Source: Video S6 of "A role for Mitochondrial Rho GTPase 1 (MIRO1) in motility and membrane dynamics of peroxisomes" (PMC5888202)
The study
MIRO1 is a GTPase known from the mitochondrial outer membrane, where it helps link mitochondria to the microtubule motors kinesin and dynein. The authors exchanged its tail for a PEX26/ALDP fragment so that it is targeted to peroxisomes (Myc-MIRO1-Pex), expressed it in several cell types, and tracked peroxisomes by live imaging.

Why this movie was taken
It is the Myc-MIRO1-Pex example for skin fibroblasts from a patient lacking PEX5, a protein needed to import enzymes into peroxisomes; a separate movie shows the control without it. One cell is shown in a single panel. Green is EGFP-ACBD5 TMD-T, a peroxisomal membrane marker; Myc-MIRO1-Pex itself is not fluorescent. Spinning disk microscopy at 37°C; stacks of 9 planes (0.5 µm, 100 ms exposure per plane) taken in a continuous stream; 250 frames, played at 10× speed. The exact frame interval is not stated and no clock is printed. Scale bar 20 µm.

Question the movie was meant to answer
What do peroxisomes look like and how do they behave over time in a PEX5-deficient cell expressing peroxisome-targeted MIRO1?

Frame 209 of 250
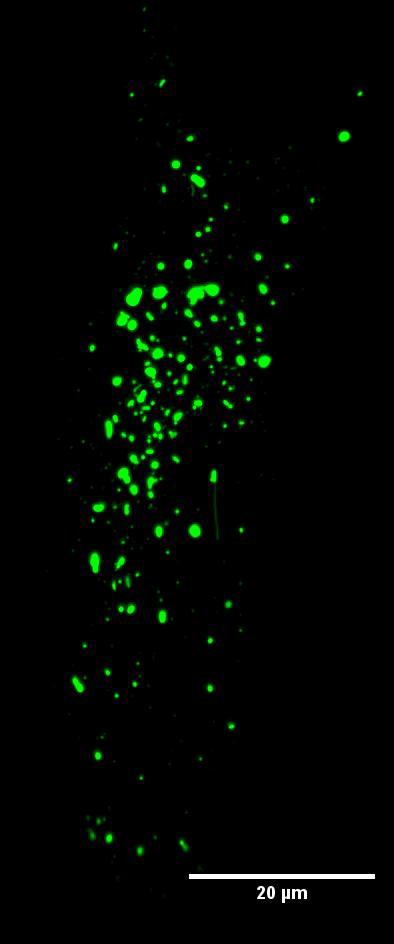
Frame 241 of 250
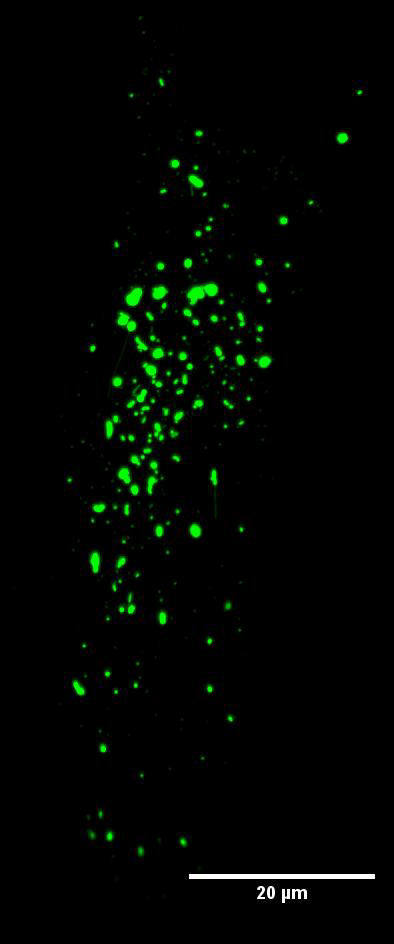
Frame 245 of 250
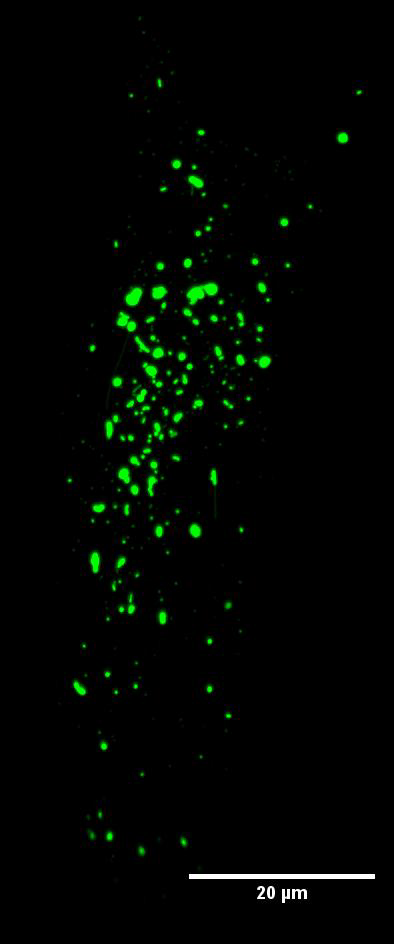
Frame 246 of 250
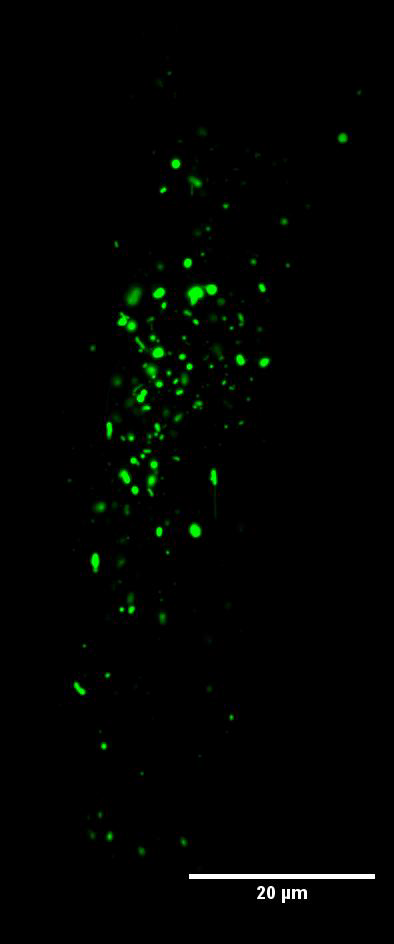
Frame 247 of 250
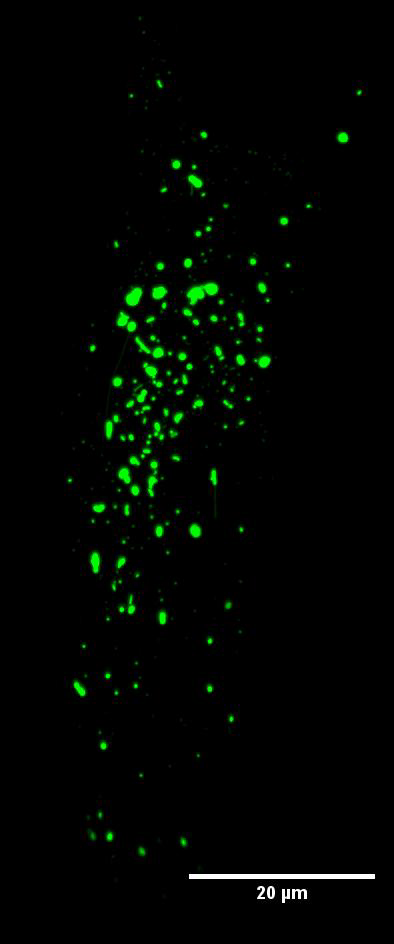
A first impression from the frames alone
Two-phase recoil: half the tubule lost in three frames, then slow shortening and a lasting 3.5 µm remnant. Seen: about 17 µm at frame 200, 8.5 µm by 203, 6.5 µm by 209, just over 4 µm by 220, then near 3.5 µm to the end. A freely recoiling tether should return fully, as the flank tubule does at frames 162-164. Inference: the tip anchor failed, but motors or links along the shaft still carry load, or part of the tubule is stabilised by a membrane-shaping protein. The first tubule (frames 1-4) also recoils in two steps.

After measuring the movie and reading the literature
Stretched peroxisome tube snaps back in two phases
In one cell, one of three recoiling peroxisome tubes lost half of its 17 µm within about three seconds while keeping about four-fifths of its membrane marker, then shortened slowly to a lasting stub of nearly 4 µm; the paper's own kymograph already plots the fast and slow phases.

What could not be tested comes first: the movie has one membrane marker and no microtubule, motor or PEX11β signal, so the cause of both the slow phase and the stub is untested.

What is seen is sound. A peroxisome in a PEX5-deficient fibroblast extends a tube of about 17 µm, whose tip rests against another peroxisome for some twenty frames and leaves after frame 200. Length falls to 8.6 µm by frame 203, 6.5 by 209 and 4.4 by 220; a stub of 3.8 µm then lasts to the end, with slight drift. One exponential does not fit the whole recoil; after frame 203 one exponential with an offset does. The stub is joined to the body throughout.

The two phases are already published. Figure 3D is a kymograph of this tube with slopes of 3.007 and 0.364 µm/s, and the text infers elastic membrane. The plot stops about 20 s after release, before the plateau. The supplement's model has no retraction in the passages found.

What the pixels add is the fate of the marker. While the tube halves in length its shaft brightens 1.57-fold and keeps 79% of its marker (91% in the differently rendered S9 file). Forty-two isolated spots show a median change of 0.96-fold over the same frames, and none of the twelve near the tube brightens comparably. The shaft then dims while the body regains area. A simple reading is that a stretched shaft contracts first and drains afterwards; fine crumpling of a slack tube is not excluded.

The count limits this. Three recoils were measured in one cell. The flank tube brightens about 33% in its first step, then disappears within two frames. The tube of frames 1-4 brightens only about 10%, holds its length for one frame, then nearly vanishes, which looks more like a temporary link. So clear brightening is 2 of 3, and slow phase and stub are 1 of 3. The first reader's comparison with a full return is right, but one stub cannot show that links or a coat are needed. None of the three other-cell movies showed a comparable tube in a scan that misses bright ones.

Other measurements against or limiting the reading: tube-plus-body signal rises 5% where it should stay level, body signal is partly saturated, and bleaching was poorly measured. Slow tension equilibration in scaffolded tubes is known in vitro (PMC5576516). The result is real, largely in the source figure, with marker retention and the stub as a small, testable remainder.

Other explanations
1) Motors or links along the shaft (about 25% for the two phases; about 45% for the stub). For: bend kept in frames 201-202; the frame 1-4 tube holds its length for one frame then vanishes (1 of 3 recoils); stub lasts at least 25 frames. Against: in the long tube brightening is shaft-wide by 202 and the slow phase is smooth.
2) Stabilised base, for example PEX11β (about 30% for the stub). For: a later review says PEX11β is needed for these protrusions. Against: stub in 1 of 3 only; no marker to test it.
3) Slack crumpling below resolution (about 20%). For: would conserve marker; mid-shaft width rises slightly, 321 to 356 nm. Against: shaft looks straight. Not separable from true widening here.
4) Focus, gain, bleaching or display artefact (<5%): tested against 42 spots and in S9. z-stream timing may distort the fast phase by a frame.
5) Separate rod (<3%): continuity in checks.

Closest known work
Nearest: PMC5888202 (opened), the same tube with both retraction speeds plotted and elasticity suggested. Left as new: marker retention during the fast step and the lasting stub, each unquantified there in the passages read. PMC10215794 (opened, passages): review by the same group; protrusions 'rapidly extend and retract', MIRO1, PEX14, PEX11β; no such analysis in what was read. PMC5576516 (opened, passages): protein scaffold slows lipid flow so tube and vesicle tension are not equilibrated; same physical idea, but in vitro, BAR proteins, ending in scission. PMC7001505, PMC6284566, PMC7262603, PMC4740372: abstracts' openings in search results only, not opened.

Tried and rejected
Single-exponential recoil and decay to zero. Separate rod. Duplicate frames. Focus or gain jump. A general claim that recoils have a slow phase or leave a stub: 1 of 3, dropped. Bleaching correction: only 6 spots passed, wide spread, so stub density is not compared with stretched-shaft density. Body brightness is partly saturated; area used. First trace of the frame 1-4 tube jumped to another spot; redone in a check, where a neighbouring spot still limits the far end. Brightness of the peroxisome touched by the tip was not usable: one window was misaligned and a fixed-point peak rose 156 to 194, which could be spot movement. First guess at the flank tube was wrong, corrected in a check.

